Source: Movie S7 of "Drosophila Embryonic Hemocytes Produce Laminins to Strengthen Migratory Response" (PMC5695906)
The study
The authors ask what laminins, extracellular matrix proteins, do in the migration of hemocytes (embryonic macrophages) in living Drosophila embryos, and whether their source matters. LanB1 encodes a laminin subunit shared by all fly laminins.

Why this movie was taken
It is one of a set of transplantations. Hemocytes from the head mesoderm of a donor embryo homozygous for a deficiency removing LanB1 were placed at the ventral nerve cord of a control host, and imaged live after about 3 h of healing. Red: donor hemocytes (mCherry-Moesin, an actin-binding marker). Green: host hemocytes (GFP-Moesin). Left panel: merge; right panel: red only. Coloured lines are tracks added by software, not structures; the colour bar encodes time. Stated interval 7 min; printed clock 0:00:00 to 1:38:01. Scale bar 30 µm.

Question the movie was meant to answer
How do donor hemocytes lacking LanB1 behave, in movement and shape, among control host hemocytes?

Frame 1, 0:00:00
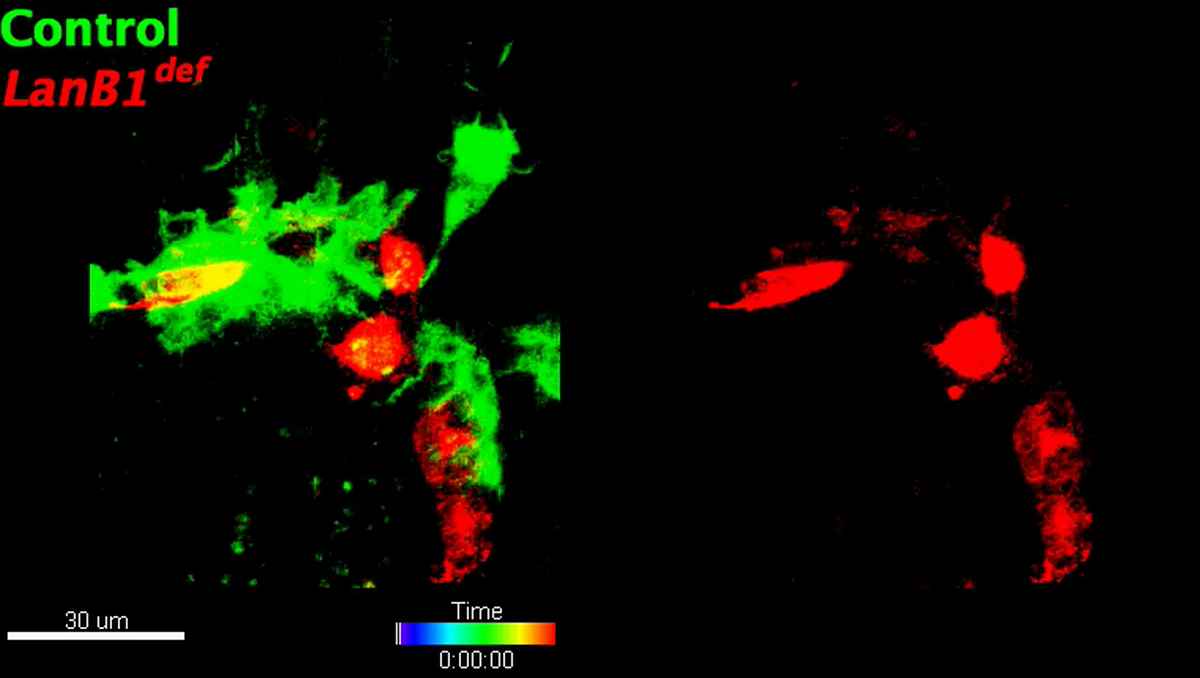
Hemocytes are the embryo's macrophages. They leave the head mesoderm, travel along the ventral nerve cord by extending actin-rich lamellae, and clear dying cells while secreting matrix. Laminin is a secreted αβγ trimer that cells grip through receptors such as integrins. LanB1 is the fly's only β subunit, so the donor cells should be unable to make complete trimers, although the host around them still can. The transplant therefore asks whether a hemocyte needs its own laminin or can use what its neighbours supply; the deficiency may remove other genes too.

About three hours after grafting, the host hemocytes look well spread: GFP-Moesin fills broad, ruffled lamellae that merge into a band, and one separate cell has a wide end with fine protrusions and a long, thin tail, probably a polarised migrating cell. The donor cells differ among themselves. Two are compact and nearly round with only short projections, one is a spindle overlying the host band, and two have patchy mCherry-Moesin around dark gaps, possibly phagocytic vacuoles. GFP spots over donor cells could be engulfed host material or overlap in depth. Poor spreading could reflect missing laminin, but also grafting stress or a corpse-filled cell body, and one frame says nothing about movement.

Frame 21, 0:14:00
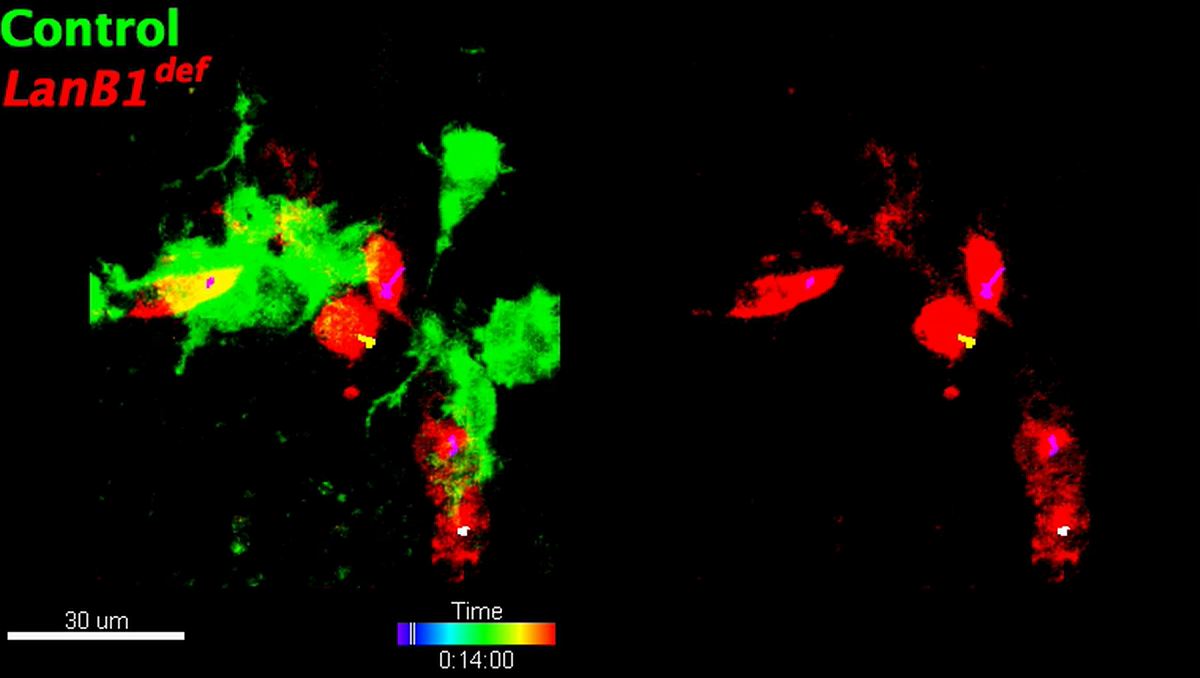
The LanB1-deficient hemocytes can still remodel their actin cortex, but they turn this into little travel. The upper round donor cell stretches into a wedge between the host band and the neighbouring host cell by 7 min, then shortens to an oval with a small tail by 14 min, so its compact shape was not fixed. The lower one flattens, rounds up again and shifts about 6 µm toward the host band, leaving a small mCherry-Moesin fragment behind. The spindle and the two patchy cells hardly move. Probably protrusions form but grip poorly; crowding or pulling by host cells could also deform and displace them.

Host cells remodel more broadly: the band opens a gap and closes it, thin processes extend, and a cell at the edge spreads into view. The tailed cell thins and shortens its tail while its body stays nearly in place, which suggests rear retraction rather than fast migration. Faint, branched donor signal above the band becomes clearer, possibly a thinly spread donor cell or debris.

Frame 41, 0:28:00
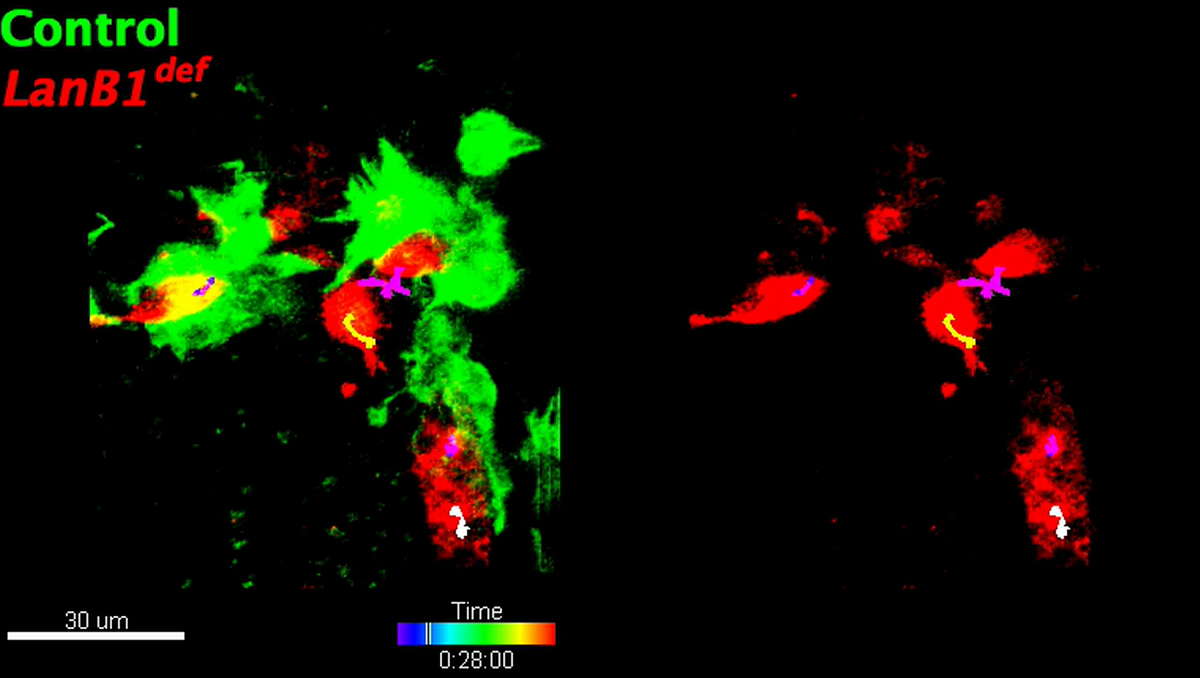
The upper LanB1-deficient hemocyte can move, but it reverses rather than travels. By 21 min it presses against the lower donor cell, and by 28 min it has moved back about 6 µm, elongated along spread host cells and only narrowly clear of its neighbour. Hemocytes are known to repel each other after contact, so this may be contact inhibition; host cells could equally have dragged it. The lower cell barely advances and grows a short tail, while the spindle extends a thin process and the patchy pair stay nearly in place.

Host cells rearrange far more. The band breaks apart, and a host cell with a spiky, fan-like lamella appears above the upper donor, beside a rounded cell that probably came from the edge group; seven-minute steps leave their origins uncertain. A small mCherry-Moesin patch now lies within the fan-like cell, perhaps engulfed donor material. The tailed cell loses its tail and points a new, opposite protrusion, suggesting repolarisation. The branched donor material condenses into separate patches, more like retraction or fragments gathered by host cells than a stably spread cell.

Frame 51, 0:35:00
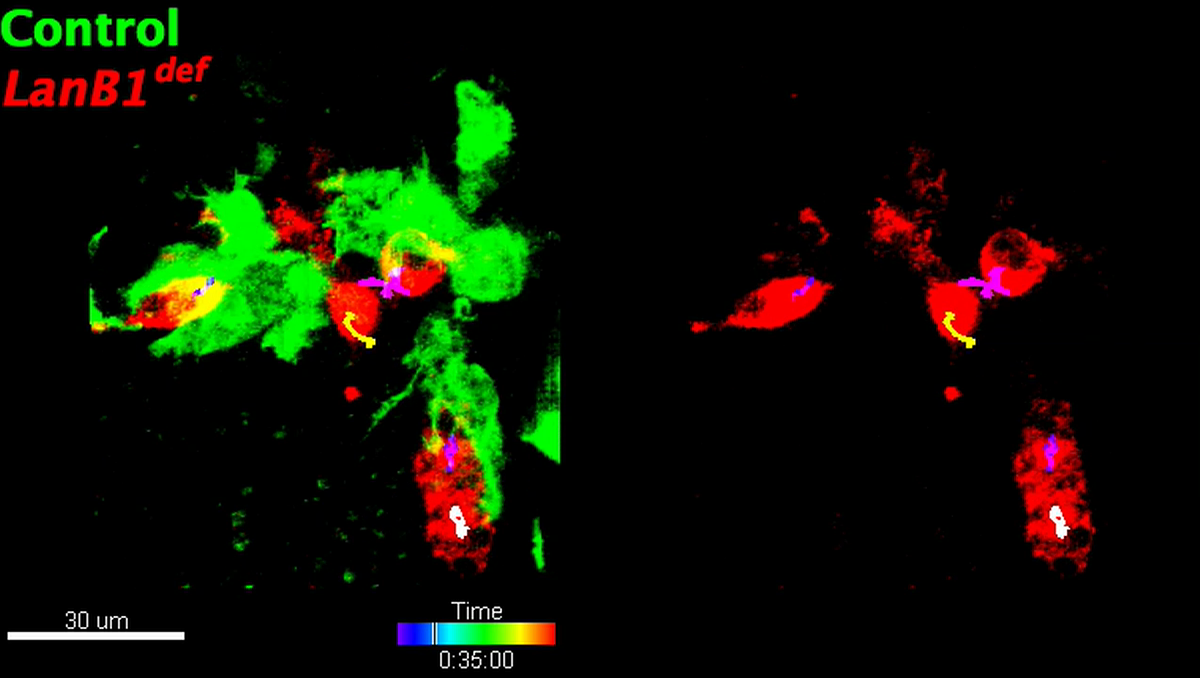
The upper LanB1-deficient hemocyte reshapes without travelling. Its mCherry-Moesin opens from a solid oval into a ring around a gap of about 4 µm, while its centre shifts only about 2 µm. The gap may be a phagosome or other vacuole, since hemocytes carry engulfed corpses. However, host GFP-Moesin follows the upper rim of the ring, so a host cell could be wrapping around the donor, or the two may overlap in depth. The lower donor retracts its tail into a pear shape. The spindle's process thins along its length until its tip remains as an almost separate bead, so the tip held its place, or was shed, rather than being pulled in. Losing protrusions without advancing fits weak or short-lived grip, but does not prove it.

Host cells keep exchanging one protrusion for another: the spiky fan becomes a broad, lacy sheet, the rounded cell above replaces its point with a trailing veil, and the band pushes lobed lamellae toward the lower donor. The branched donor patches extend again toward that cell, so at least part is probably a thin, living cell rather than only fragments.

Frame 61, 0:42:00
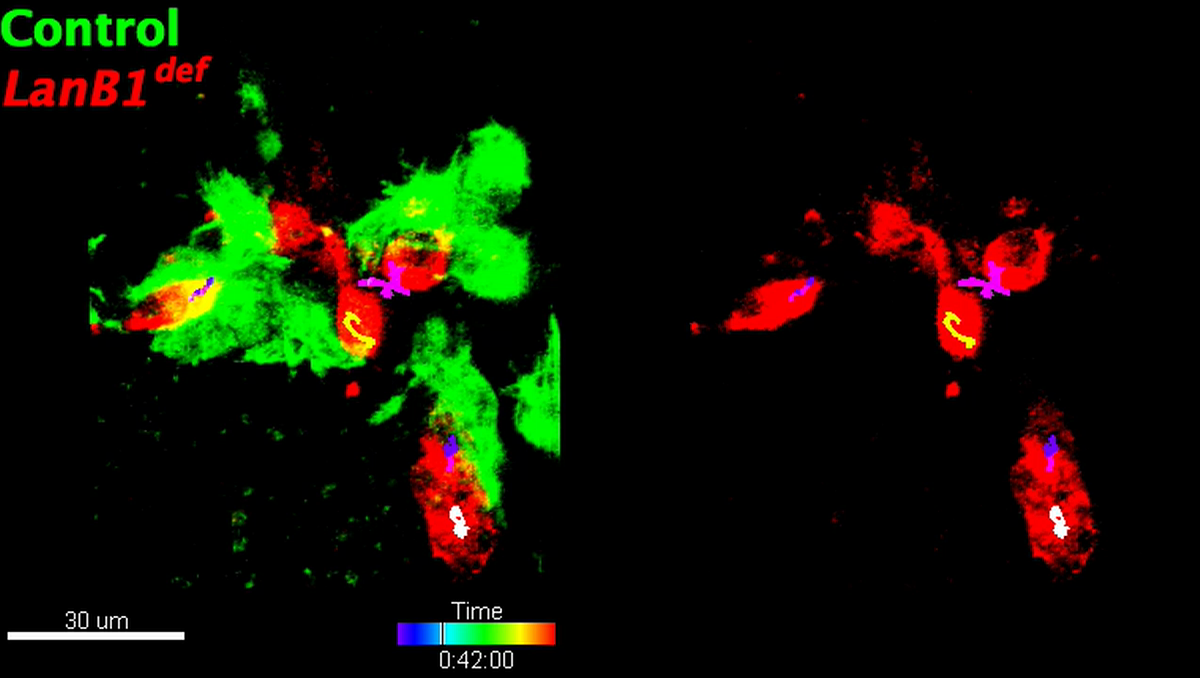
The LanB1-deficient hemocytes can still build a long protrusion, but their cell bodies barely travel. The branched donor material gathers into a compact body with a curved arm about 10 µm long that meets the lower donor, which moves only 2-3 µm away from it. This strengthens the case for a living cell. The arm could belong to either cell, or one stretched cell could include both bodies. The upper donor keeps its ring shape and place, so the gap is a lasting feature such as a vacuole or a host-wrapped pocket. The mCherry-Moesin patch inside the host sheet above it, faint at 35 min, is bright again and still lies within the sheet. That lasting association makes engulfed donor material more likely, though a donor process or overlap in depth remains possible.

Host cells move and spread more. The band pushes a ruffled lamella under the lower donor, and the lacy sheet draws in to a spiky wedge. The rounded host cell advances about 7 µm to join it, in the direction of its veil, so that veil was probably a leading lamella rather than trailing. The spindle and patchy pair stay nearly in place.

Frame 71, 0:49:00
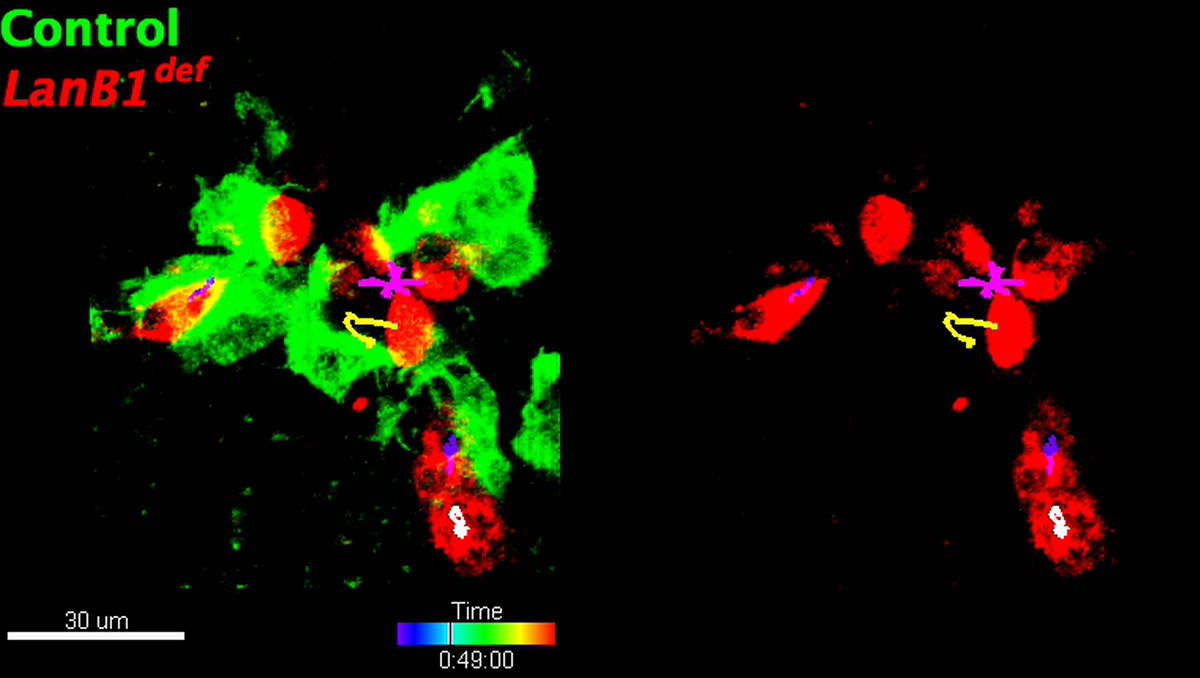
The LanB1-deficient hemocytes lose their connecting arm, and only one of the two bodies springs away. The lower donor shifts about 8 µm in 7 min, its largest step so far, and ends as a smooth oval against the upper donor. The formerly branched cell rounds up beside the host band within about 1 µm of where it was, so two separate cells now look likelier than one stretched cell. In other studies, colliding hemocytes build tension across an actin-linked contact and retract together when it releases (PMC4398973). A one-sided, partly sideways jump fits that poorly unless the oval cell was held in place, although weak grip could let the lower cell move more. Host pulling is at least as likely, because the band's lamella and fine processes from the host cell below reach the lower donor. Two mCherry-Moesin patches remain between the bodies, probably arm remnants or another thin cell. The earlier view that donor bodies barely travel needs softening: they can be displaced quickly, but without a visible leading lamella.

The upper donor's actin gathers on one side of its gap, leaving a thin rim. Its host neighbours flatten into one broad sheet, while the spindle and patchy pair stay nearly in place.

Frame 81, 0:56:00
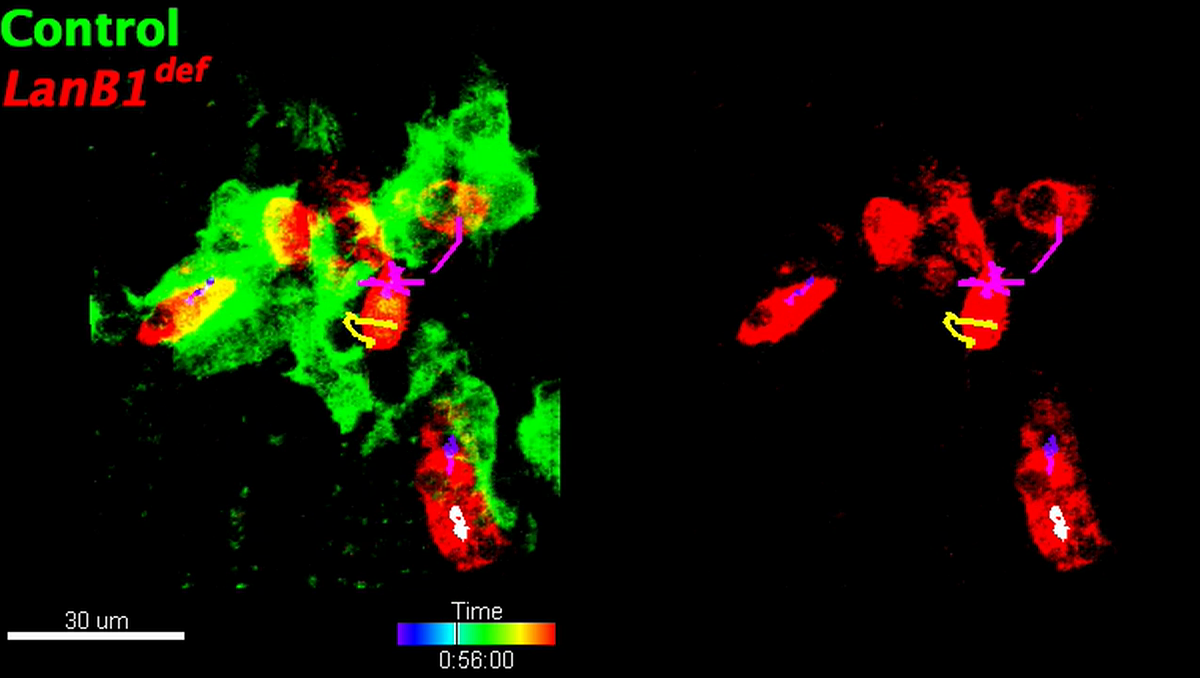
The two LanB1-deficient hemocytes that had been pressed together separate. The upper one moves about 10 µm into the host sheet, its largest step so far, while the lower one backs off about 4-5 µm toward the band. Moving apart after contact again fits mutual repulsion. However, the upper cell shows no leading lamella and the host sheet stretches the same way, so it may have been carried. Its mCherry-Moesin rim closes around a wider gap, now ringed by GFP-Moesin overlap; it could lie on, under or inside a host cell.

The patches between the donors expand into a thin, looped body that meets the lower donor's tapered end. This corrects the last note: they are more likely another thin donor cell than arm remnants.

The host band withdraws from beneath the lower donor while extending processes among the donors above. The small mCherry-Moesin fragment disappears, either cleared or out of focus. The spindle and patchy pair stay nearly in place.

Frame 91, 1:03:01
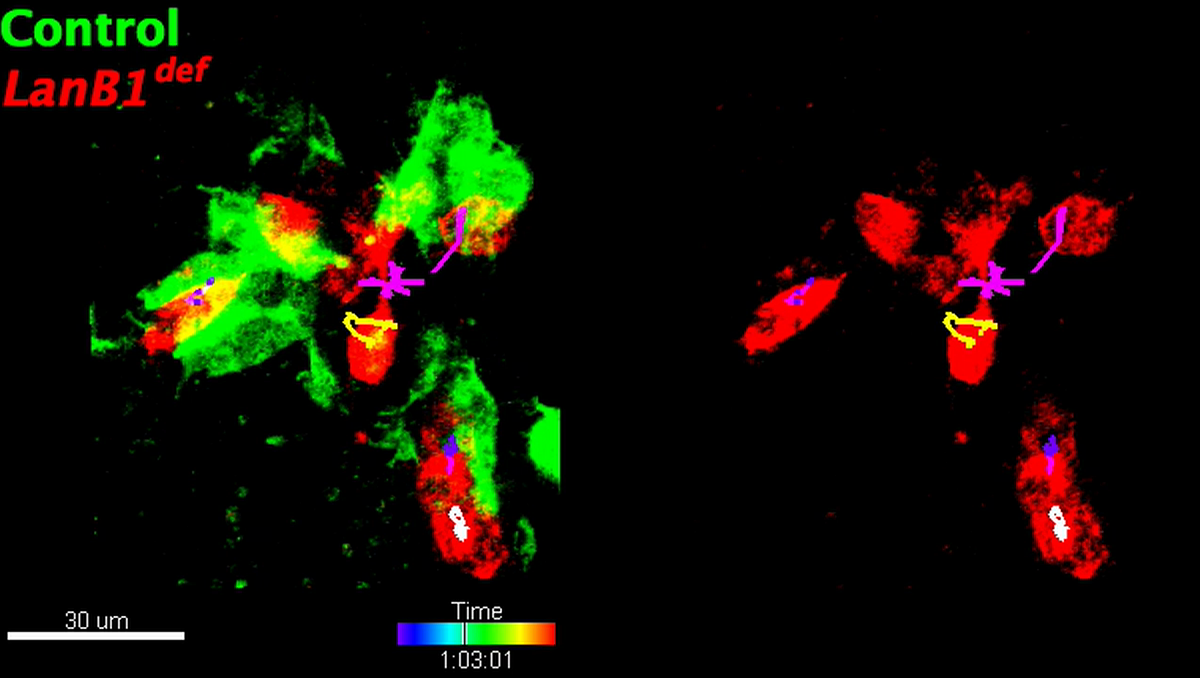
The LanB1-deficient hemocytes keep separating, and here host pulling is harder to invoke. The lower donor slides about 6 µm away from the thin donor cell, drawing its near end into a narrow neck, while the host band withdraws from its side and leaves it almost free of GFP-Moesin. Repulsion after contact, or recoil as a shared contact releases, could explain this. Its far end stays smooth, with no visible lamella, so weak, amoeboid-like movement is also possible. The overlying track hides whether the neck is still attached.

The looped donor becomes a branched body reaching the host sheet, so at least one mutant cell can form broad protrusions beside laminin-producing hosts. The upper donor shifts about 5 µm out to the sheet's edge as its gap fills with patchy mCherry-Moesin. This weakens both the lasting-vacuole and the engulfed-cell readings. A small donor fragment is visible below, possibly the earlier one back in focus. The spindle and patchy pair stay nearly in place.

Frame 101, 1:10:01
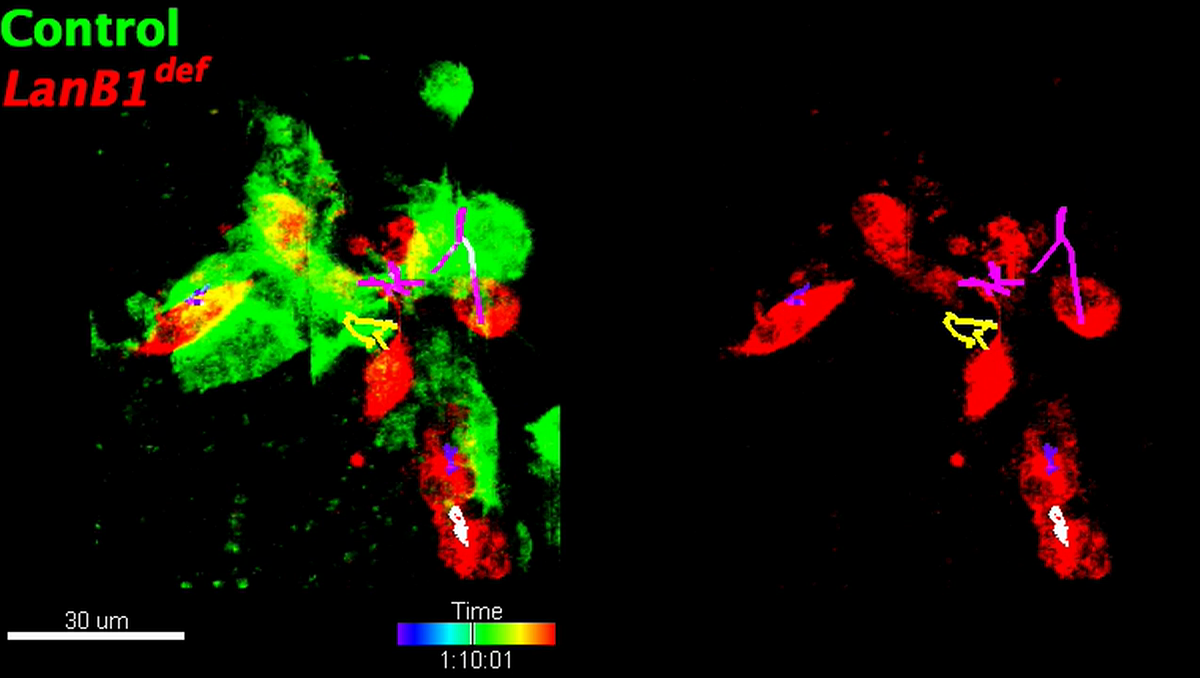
The LanB1-deficient hemocytes can cover ground quickly, but they still do so as compact bodies. The upper donor moves about 14 µm, its largest step so far, and ends round beneath the host sheet with no visible lamella. The host sheet draws in the same way, so the donor may have been pushed or carried. The lower donor slides another 6-7 µm, spinning its neck into a fine mCherry-Moesin thread toward the thin donor. This settles the earlier doubt: the neck had not fully released. It now resembles a retraction fibre or stretched contact, and makes simple recoil less likely, because a force must lengthen it.

The thin donor breaks its branched spread into rounded lobes, probably retracting or fragmenting, so that spreading did not last. Host lamellae now bridge this space and engulf or overlie the oval donor beside the band, while a rounded host cell appears apart above. The spindle and patchy pair stay nearly in place.

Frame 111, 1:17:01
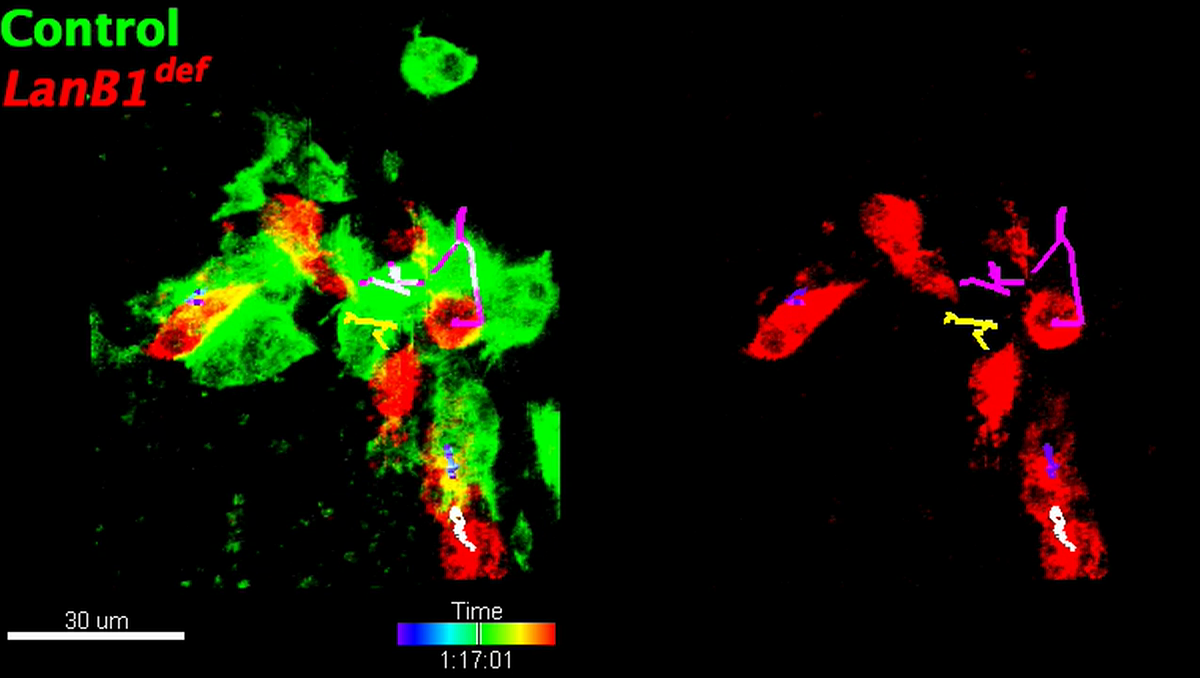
One LanB1-deficient hemocyte now spreads while the others stay compact. The oval donor beside the band draws out a broad, tapered process about 8 µm long, and its visible area rises from about 95 to 130 µm². The process runs where the nearest lobe of the thin donor lay, so the oval cell either protruded along it or joined with it. This is the clearest sign yet that a mutant cell can extend beyond a spike, although the cell body does not follow.

A broad host sheet spreads across the gap that the mCherry-Moesin thread had crossed. The thread is no longer visible, yet the lower donor moves only 1-2 µm, so its release, if that is what happened, produced no obvious recoil. Its far end frays into patches mixed with GFP-Moesin, possibly a weak protrusion, shed fragments or host contact. The upper donor moves back about 6 µm between host lamellae as a round cell with a central gap. Because the gap recurs after filling, a vacuole or a change in focal level is plausible again.

Above the band, host lamellae thin and split, leaving much of the oval donor free of GFP-Moesin, so overlap is likelier than engulfment. The thin donor's remaining lobes shrink, while the rounded host cell above flattens and grows fine protrusions. The spindle and patchy pair stay nearly in place.

